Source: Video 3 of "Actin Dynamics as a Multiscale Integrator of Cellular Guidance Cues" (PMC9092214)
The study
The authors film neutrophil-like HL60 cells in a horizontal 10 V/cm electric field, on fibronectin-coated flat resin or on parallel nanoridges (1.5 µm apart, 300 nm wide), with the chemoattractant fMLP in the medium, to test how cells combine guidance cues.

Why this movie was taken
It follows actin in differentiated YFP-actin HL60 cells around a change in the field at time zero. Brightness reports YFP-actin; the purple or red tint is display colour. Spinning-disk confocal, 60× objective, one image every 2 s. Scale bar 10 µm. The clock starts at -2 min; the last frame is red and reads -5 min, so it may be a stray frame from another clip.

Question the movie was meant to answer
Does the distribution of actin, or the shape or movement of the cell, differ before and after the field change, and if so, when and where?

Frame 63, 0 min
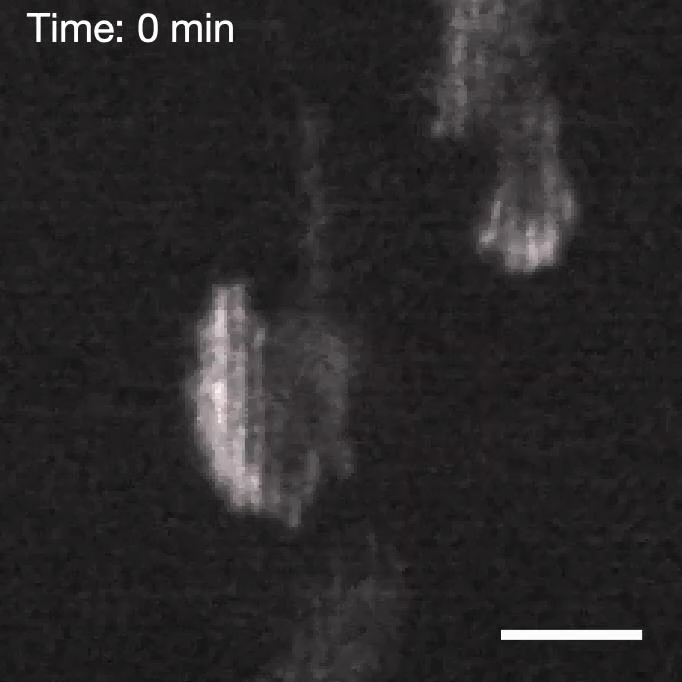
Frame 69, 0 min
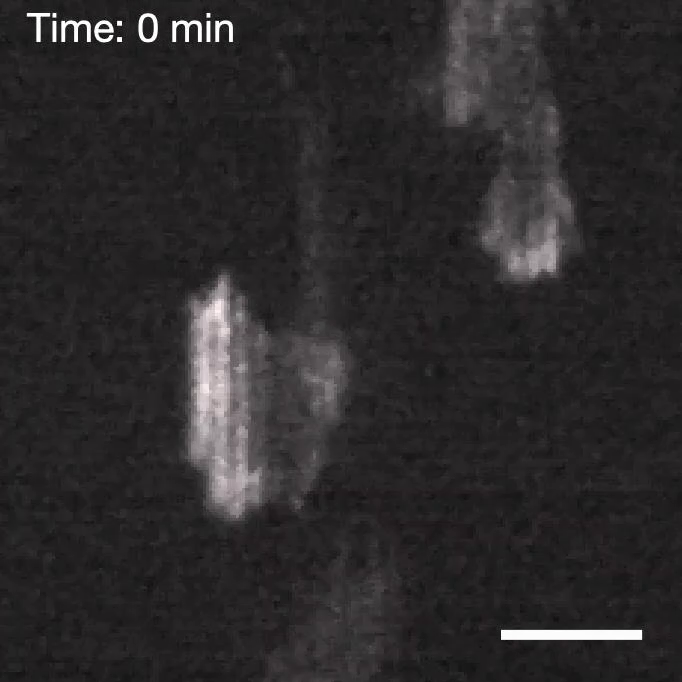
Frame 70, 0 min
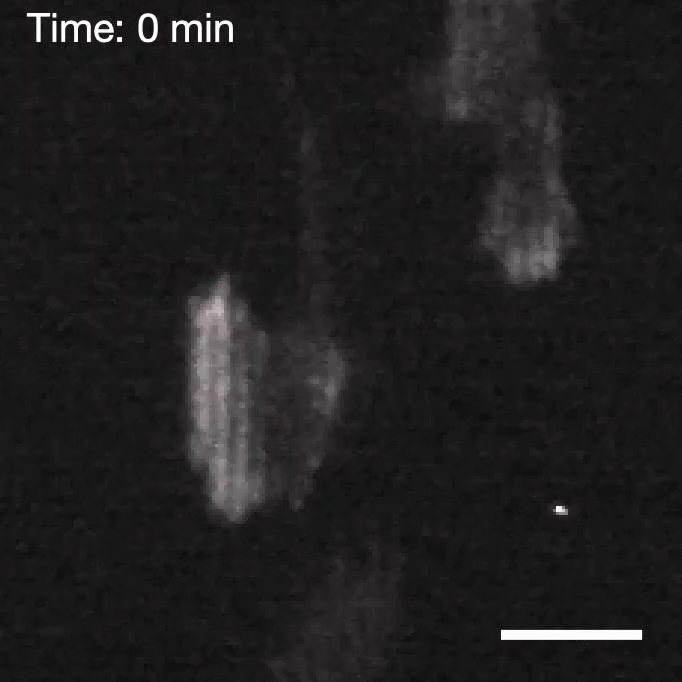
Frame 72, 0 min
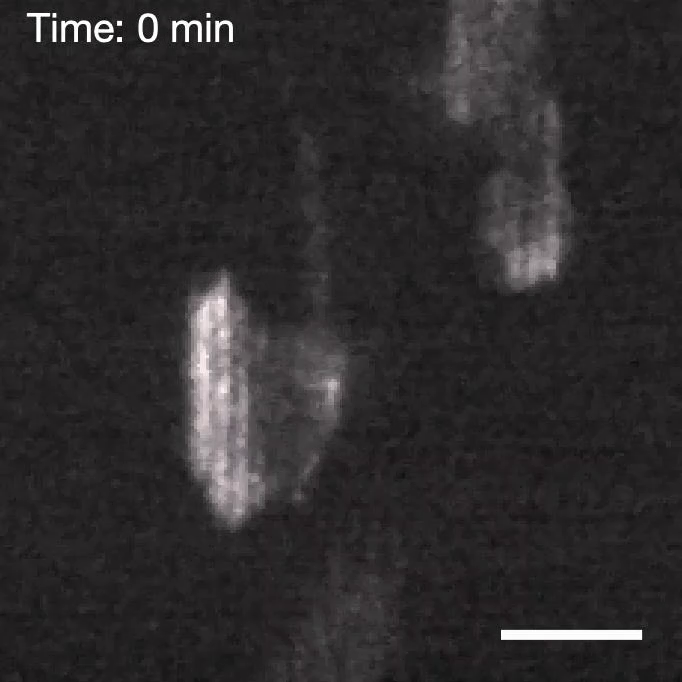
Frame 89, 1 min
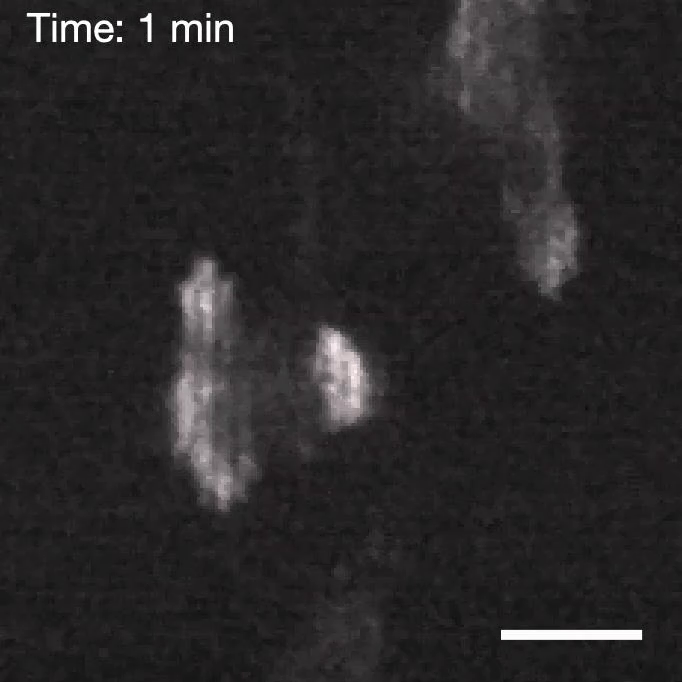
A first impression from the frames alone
The reversed front starts as one compact actin spot at the former rear, seconds after the field change. Seen: a diffuse YFP-actin patch appears on the trailing margin by frame 69, condenses into a compact spot by frames 72-73 without moving the edge, then becomes a half-moon with a nearly straight inner side and a bulging outer side by frames 83-89. Known: neutrophil rears are rich in RhoA and myosin II, which normally oppose front formation. The background predicts no single-point start. A field acting on the whole cell might be expected to shift activity gradually across it, whereas this looks like a threshold-like, all-or-none ignition. Inference: the field lowers the threshold on the new favoured side and one excitable site fires, perhaps helped by cortical actin already gathered where the earlier rear process was absorbed. The timing is only seconds and could be chance in one cell.

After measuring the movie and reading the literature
New cell front ignites at the old rear
In one filmed cell, a patch of actin lit up at the former rear 6 to 24 seconds after the electric field was reversed and grew into the new front while the old front was still there, an event the source paper already reports for this same cell.

What cannot be tested comes first: there is no sham switch, no second perpendicular-ridge movie and no signalling reporter, so cause and mechanism stay inferences from one cell.

A neutrophil-like cell moves left on ridges perpendicular to the field when the field is reversed. The clip is Supplementary Movie 4; the same cell is Fig. 3A. Frame 61 is taken as time zero, and the switch could last up to 10 s.

The observation holds in 1 of 1 main cell. Measured against the old front in the same frame, the rear stood at 0.32 just before the switch, 0.50 at +6 s and 0.70 at +10 s. It then held a plateau until about +20 s and brightened to 1.10 at +24 s and 1.5 at +30 s. The outline kymograph shows one origin at mid-rear, fanning both ways. The edge moves only from about +34 s, and the inner side stays straight. The old front clearly fades only after the patch is established, with steady sharpness. The patch starts about five frames earlier than the first reader said.

Several measurements speak against a strong reading. Over a longer baseline, rear peaks in frames 24-56 reached 0.60 and overlap the dim stage; frames 16-20 were brighter still, though that strip may include side streaks of the front. The bright stage does exceed the sampled peaks from frame 24 on. Rear patches also appear before reversal in 2 of 2 other reversal movies, and the patch that formed after reversal in Video2 failed. So 0 of 2 repeat the clean sequence. The plateau argues against a simple all-or-none switch.

The best reading, about 60%, is that reversal biased actin nucleation toward the new cathode. The site and the paper's paired shifts on perpendicular ridges (Fig. 5, n = 9, mostly in that direction) support it. Chance is the main rival. Leftover rear actin may contribute, but its trace is faint.

The finding is in the source paper. Its text says new actin waves nucleated on the side facing the new cathode, isolated from the old front, and Fig. 3C plots a narrow origin near 0.5 min that widens. Giant Dictyostelium initiate at the new side before silencing the old, and light-activated HL60 rears switch first while the old front declines later. What remains is a seconds-scale staging in one cell, a reason to measure latencies over many reversals and shams.

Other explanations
1) Chance rear burst near the switch (about 25-30%). For: one cell, no sham; earlier rear peaks; rear patches before reversal in Video1 and Video2. Against: none of the sampled peaks in frames 24-60 reached the bright stage; cathode-facing position; the paper's paired data.

2) Actin left from the absorbed rear process as a contributor (about 25%, not exclusive). For: a faint brightness drifts from y about 325 (frame 50) to about 360 (frames 58-63), near the patch at y 376-387. Against: it did not brighten before the switch and is near noise.

3) Local height change or membrane folding (about 5%). Against: front sharpness is steady and the patch becomes a protruding front. One plane only, so not excluded.

4) Display scaling or tint change (<2%). Against: the within-frame ratio jumps at frame 64, not 61.

5) Contraction gathering existing actin (about 5%). Against: outward spread. Untested without a myosin reporter.

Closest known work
Nearest: PMC9092214 (source, opened): same cell, same event, same nucleation-bias reading. Left as new: only the seconds-scale timing in one cell.

PMC8942472 (opened, passages): giant Dictyostelium. After reversal new waves appear near the new cathode within 3 min and old-side inhibition takes longer; read as shifted excitable thresholds. Differs in species, giant cells, many waves, slower timing.

PMC8595366 (opened, passages): optogenetic activation at the HL60 rear. Cdc42 rises almost immediately, direction flips at 27 s, cross-point at 51 s, old front declines later; strong rears are refractory. Same order and similar timing; differs in stimulus (light), channels and reporter.

PMC10553818 (opened, passages): backs of HL-60 cells respond less to opto-PI3K; no field.

PMC10150694 (search listing only, not opened): competing fronts in forked channels.

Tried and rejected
My first report called the event dim-sag-bright; integrated signal shows a plateau, so the sag is withdrawn. Baseline from frames 51-60 alone made the dim stage look more than 10 SD; the longer baseline overlaps it. Unnormalised brightness (display rescales per frame; replaced by within-frame ratios). Precursor rise just before the switch: none clear in frames 51-63. Global refocus: not supported. Clean repeat in Video1 or Video2: none. Synchronous neighbour response: none. A fixed front window was invalid before about frame 30. Searches 25-27 and 31-33 (titles and abstracts, open papers) returned no paper evidently describing this seconds-scale sequence in a field.

